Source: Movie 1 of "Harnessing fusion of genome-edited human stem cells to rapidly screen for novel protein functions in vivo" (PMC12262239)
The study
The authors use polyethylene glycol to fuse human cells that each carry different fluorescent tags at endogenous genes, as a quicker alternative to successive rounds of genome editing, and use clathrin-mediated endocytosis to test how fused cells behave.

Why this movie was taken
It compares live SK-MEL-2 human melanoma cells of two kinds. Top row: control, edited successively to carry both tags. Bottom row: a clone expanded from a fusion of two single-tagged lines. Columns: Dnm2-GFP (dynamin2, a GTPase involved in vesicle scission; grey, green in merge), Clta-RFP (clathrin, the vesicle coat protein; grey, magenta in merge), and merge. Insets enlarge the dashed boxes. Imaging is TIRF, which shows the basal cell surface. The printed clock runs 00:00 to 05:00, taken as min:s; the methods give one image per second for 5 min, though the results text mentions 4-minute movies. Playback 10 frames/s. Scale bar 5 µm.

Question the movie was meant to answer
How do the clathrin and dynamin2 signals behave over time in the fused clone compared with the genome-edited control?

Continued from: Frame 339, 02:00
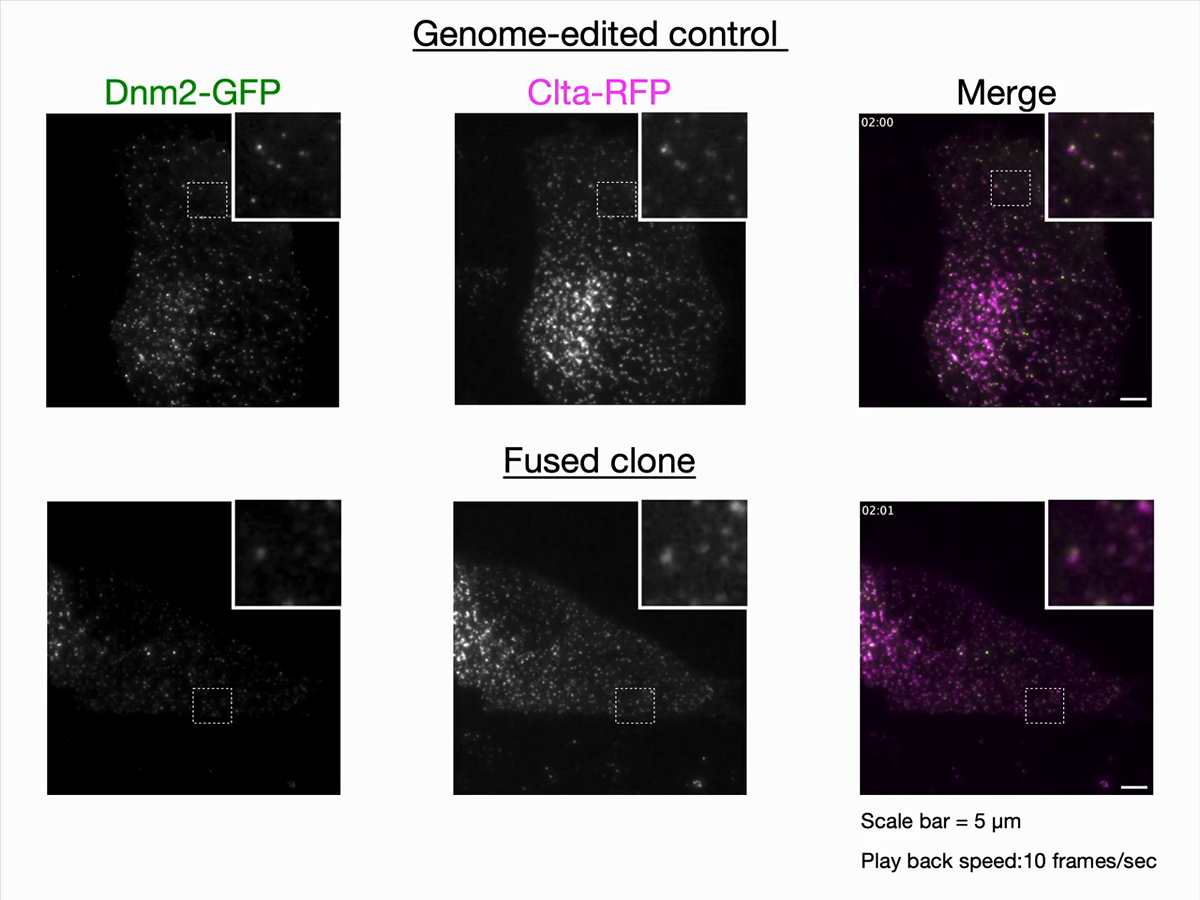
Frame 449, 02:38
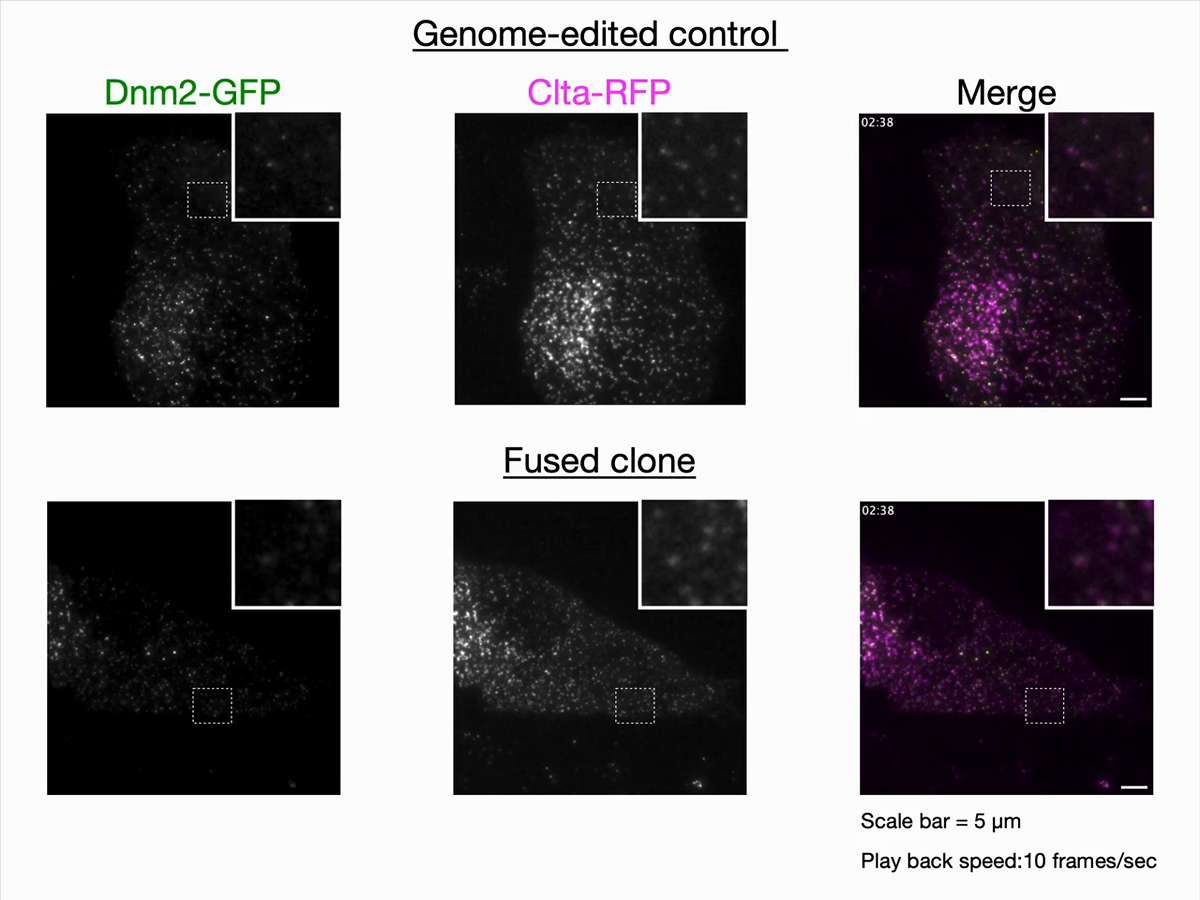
The fused clone has now probably completed the sequence at the pit I was following. Dynamin2 at that coat collapses between 02:01 and 02:04, and its own clathrin goes by about 02:05, while the sister coat only about 0.3 µm away stays bright. Coat first, dynamin2 next, then loss of both beside an unchanged neighbour is the best candidate so far for scission, since a focus shift would have dimmed both coats. A clathrin spot without dynamin2 then shows for two or three seconds just under 1 µm away; it could be the released vesicle before uncoating or an unrelated carrier, so release is still not proven.

The sister coat keeps its clathrin through the whole interval with little dynamin2, which begins to gather on it only at about 02:37. Two pits side by side therefore mature more than half a minute apart.

In the control's region, the remaining strong dynamin2 site and its neighbours lose dynamin2 over the interval, while several clathrin spots remain and dynamin2 appears at another site. This again fits unsynchronised turnover, though some bleaching may add to the general dimming.

Two dynamin2-bright sites in the clone's interior persist beyond typical pit lifetimes, favouring stalled pits or repeated recruitment. Both crowded clathrin regions also remain.

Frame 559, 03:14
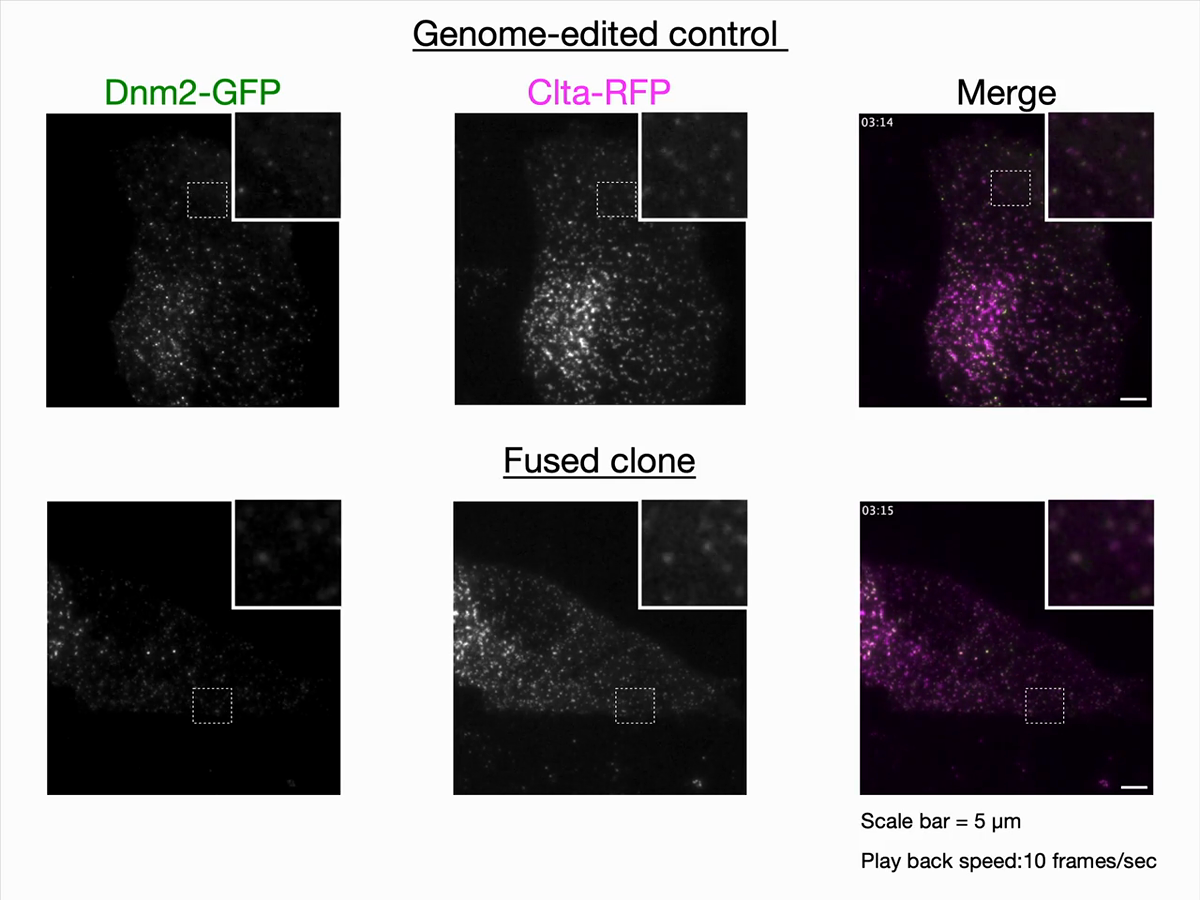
The fused clone is holding dynamin2 on the sister coat left by the earlier loss, in one long visit. Dynamin2 is strong there by 02:41, sags at about 02:54, peaks near 03:01 and is still present at 03:15. Clathrin at the site falls to about half between 02:43 and 02:54 and stays low while dynamin2 is at its peak. That fits a pit whose coat is shrinking or moving inward as its neck matures, or one member of an unresolved pair leaving, but bleaching may add to the fall.

Near 03:08 dynamin2 drops by almost half for only about two seconds and returns at the same place, with clathrin hardly changed. A coat takes tens of seconds to build, so this is probably a fluctuation of one pit rather than scission followed by a replacement. More than half a minute of dynamin2 without loss of the coat is longer than a typical burst, so this pit may be stalled.

In the control's region, the dynamin2 site seen at 02:38 has gone, while another gains dynamin2 by about 02:56 and still carries it at 03:14 over weak clathrin. The clone's two long-lived interior sites and both crowded clathrin regions persist, so both cells still combine turnover with stable structures.

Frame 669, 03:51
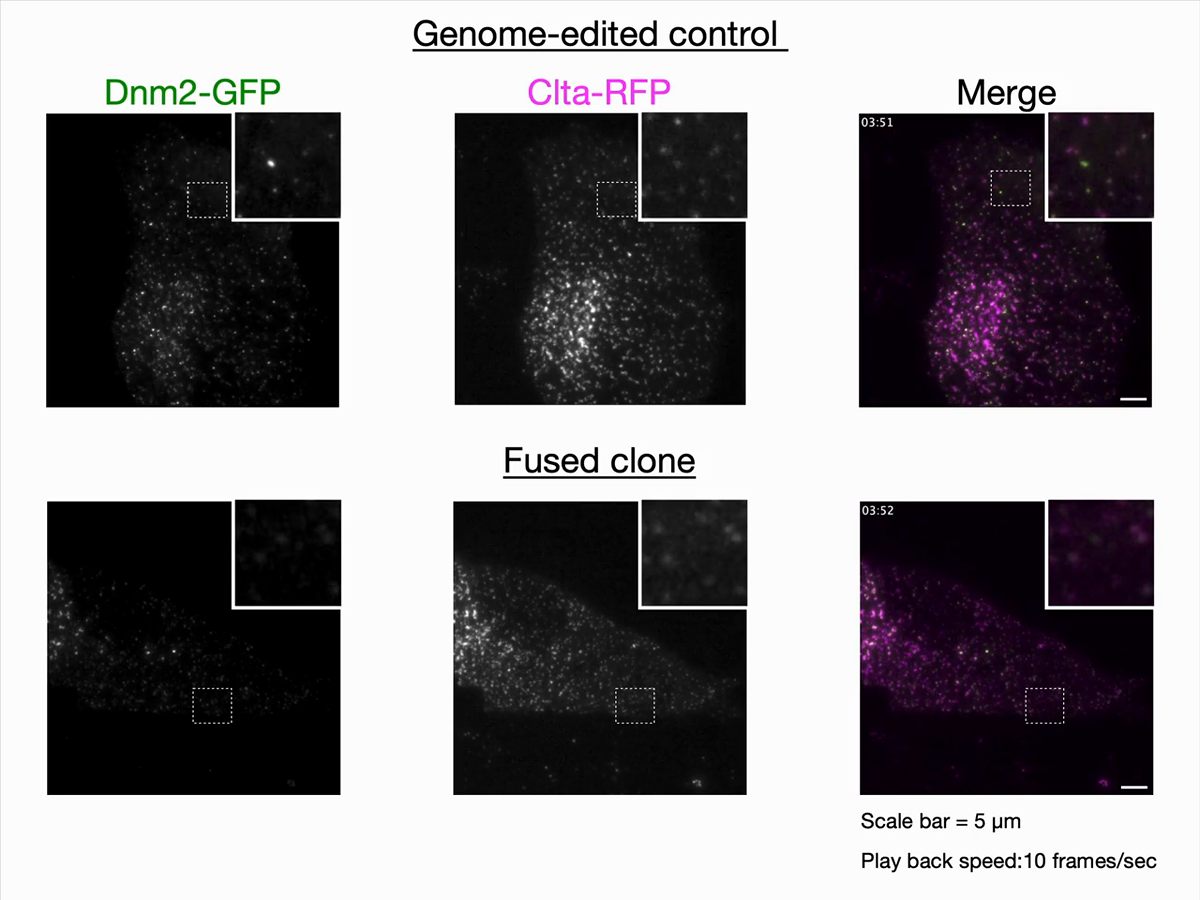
The control cell is now building dynamin2 at one site, the clearest gradual recruitment yet seen in its enlarged region. Dynamin2 first visits the site briefly at about 03:18 and fades within two seconds, then returns from about 03:24. It levels off between 03:30 and 03:40, roughly doubles by 03:46 and is still near its strongest at 03:50. A flicker followed by a sustained rise is the pattern reported before scission in other cells, where the last rise takes about 20 to 30 seconds (PMC3323523). The rest of that region changes little, so focus is an unlikely cause. Clathrin there is weak and does not rise in step, which fits neck assembly on a small or weakly labelled coat. By 03:50 the spot is elongated, as if a second dynamin2 site has formed against the first. Scission would be expected soon but has not been seen. A weaker dynamin2 site persists nearby, and the one present at 03:14 has gone.

In the fused clone's enlarged region, the site with prolonged dynamin2 loses most of it by about 03:20 but keeps clathrin, and several other clathrin spots show no comparable burst. General dimming could contribute, so this does not establish a difference between the cells. The clone's two long-lived interior dynamin2 sites persist, as do both crowded clathrin regions.

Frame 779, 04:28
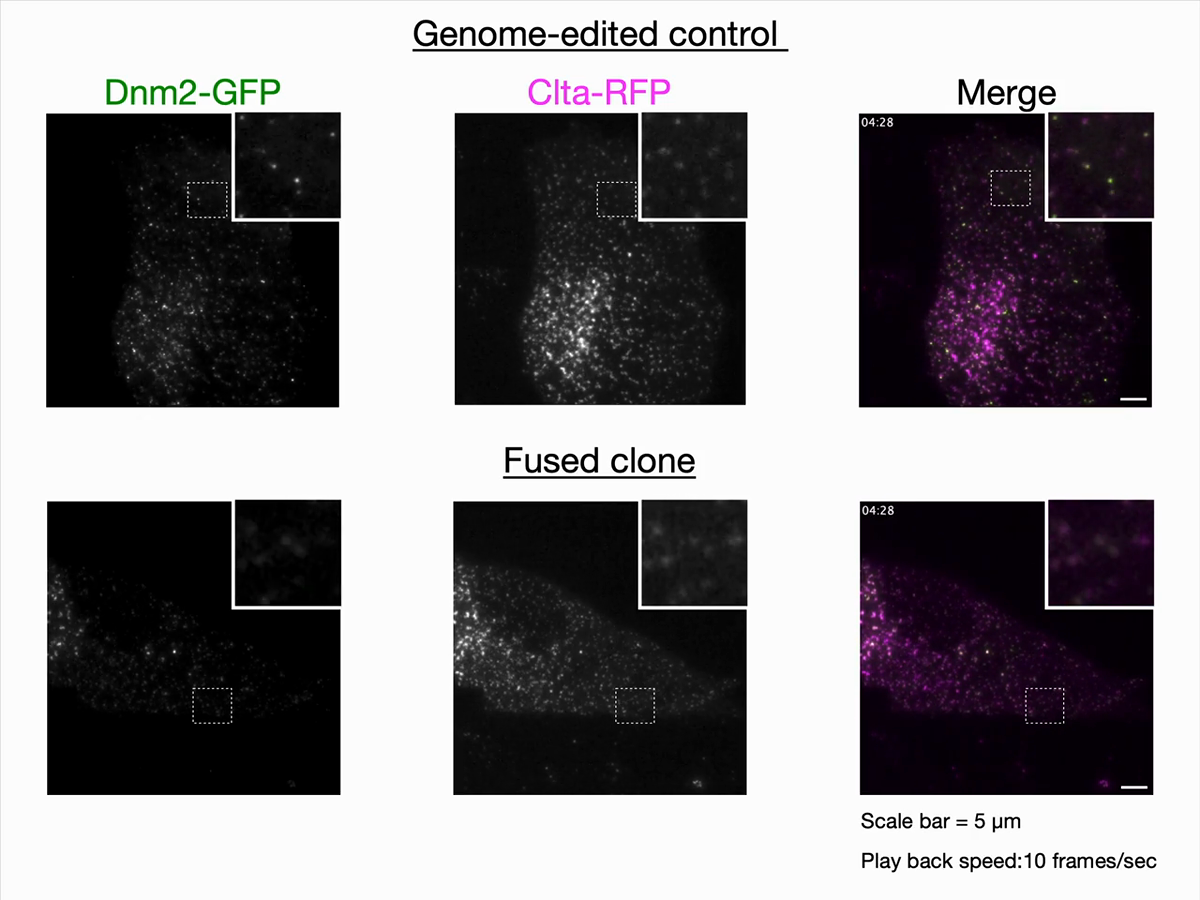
The control cell has now lost the dynamin2 it was building, as expected if the neck was cut. The signal more than halves between 03:50 and 03:53, as the elongated spot resolves into two and then leaves only one, weaker site about 0.2 µm away that lingers past 04:20. A slow rise followed by a fall within about three seconds fits scission and dynamin2 dispersal. The weak clathrin there does not fall with it, however, so either the departing coat was too faint to register or the remaining clathrin belongs to the neighbour.

Other coats in this region then load dynamin2. Two close sites are distinct by about 04:05 and both bright by 04:20; one then loses most of its dynamin2 by 04:26 while the other keeps brightening to 04:28. The lingering site beside the lost one also strengthens from about 04:24, so pits close enough to share a patch of membrane take turns with dynamin2. In other cells, persistent coated structures can release several vesicles in succession (PMC3323523).

In the fused clone's enlarged region, dynamin2 fluctuates weakly and is slightly stronger over a patch of clathrin at 04:28, without a clear burst. Its two long-lived interior sites and both cells' crowded clathrin regions persist.

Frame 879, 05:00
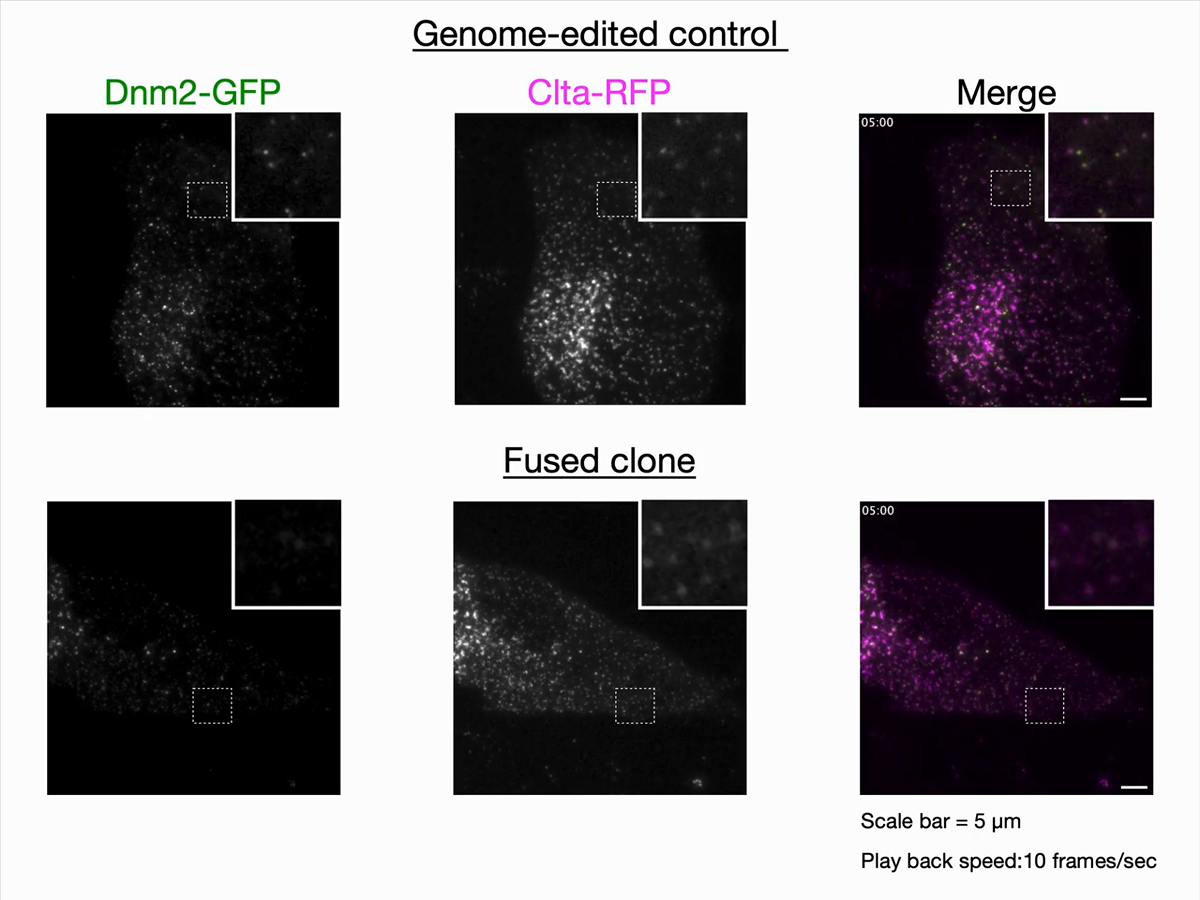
The control cell is still cycling dynamin2 through its coats as the movie ends. In its enlarged region, one of the two bright dynamin2 sites from 04:28 has nearly gone by 04:34 to 04:36, while the other brightens, holds to about 04:39 and fades by 04:44. These brief, staggered bursts would fit separate necks being cut, but the weak clathrin at both places shows no clear fall, so vesicle release is not confirmed. By 05:00 dynamin2 has built up at several other spots that carry clathrin, probably the next pits maturing.

In the fused clone's enlarged region, dynamin2 only flickers weakly, and at one coat it is lost by about 04:52 while the clathrin persists. Fewer mature pits or bleaching could explain this. The two interior dynamin2 sites and both crowded clathrin regions last to the end.

Across five minutes, both cells recruit dynamin2 to clathrin sites and mix transient with long-lived structures. The clone twice showed a coat before its dynamin2, and once, near 02:05, both then vanished together. Fusion therefore has not visibly abolished this coupling, but equal lifetimes or scission efficiency would need many tracked sites.

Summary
In clathrin-mediated endocytosis, clathrin coats bend membrane into pits, and dynamin2 gathers at the neck to cut the vesicle free. In both cells, dynamin2 came and went at sites that were out of step with one another, often at neighbours only a fraction of a micron apart. In the fused clone, dynamin2 built on an existing coat from about 00:32 to 00:42, but that pit then outlived the burst and was still faintly visible at 01:22. A second coat gained dynamin2 by 01:58 and lost both proteins by about 02:05 while its sister coat stayed, the best candidate for scission. The sister coat then held dynamin2 from about 02:38 to 03:17 with only a two-second dip. In the control, one site flickered at 03:18, rose from about 03:24 to a peak near 03:46 to 03:50, and more than halved by 03:53, but its weak clathrin did not visibly leave. Crowded clathrin regions, probably plaques or pit clusters, persisted to 05:00 in both cells. Both labels dimmed throughout, mainly early, which is probably bleaching.

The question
The movie answers this partly, and in favour of the clone working. Averaged over about 280 isolated dynamin2 bursts in the clone, clathrin at the site rises before the burst, peaks within a few seconds of it and falls by about 70% over the next half minute: coat and dynamin2 remain coupled. Averaged over about 125 bursts in the control, dynamin2 rises over about 30 seconds and then falls, but the clathrin is weaker relative to that cell's bright structures and changes less. Single sites show both outcomes: a clone pit lost both proteins together (02:01 to 02:05), another kept its coat after a burst (00:42 to 01:22), and a control site lost dynamin2 while weak clathrin stayed (03:50 to 03:53). Burst durations cannot be compared fairly, because the clone's faint dynamin2 is cut off to black by the display scaling. One cell of each kind cannot establish equal lifetimes or scission efficiency.

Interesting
1. Two interior sites in the clone hold bright dynamin2 from 00:00 to 05:00, far beyond typical pit lifetimes of about a minute (PMC2731173). They could be stalled pits or sites of repeated recruitment. Persistence is fairly certain, the cause is not. Photobleaching single sites would test dynamin2 exchange, and a pH-sensitive cargo assay would test for scission.

2. In the control, some strong dynamin2 spots carry little clathrin, and at one of them clathrin appeared as dynamin2 left (about 00:58 to 01:15). They could be small or poorly labelled coats, or clathrin-independent sites, with a new coat forming later at the same place. I am confident of the order at this one site and unsure of its meaning. An adaptor marker such as AP2 would show whether a coat was there from the start.

3. Clathrin spots become sparse in part of the clone's interior, mostly between about 00:20 and 01:20, and remain so at 05:00; a smaller gap lies beside the control's crowded region later on. The membrane may have lifted from the glass, perhaps under the nucleus, or pit formation may have fallen locally. The diffuse signal there also falls a little more than in the neighbouring membrane, which slightly favours lifting. A membrane dye in TIRF, with matched epifluorescence, would distinguish these.

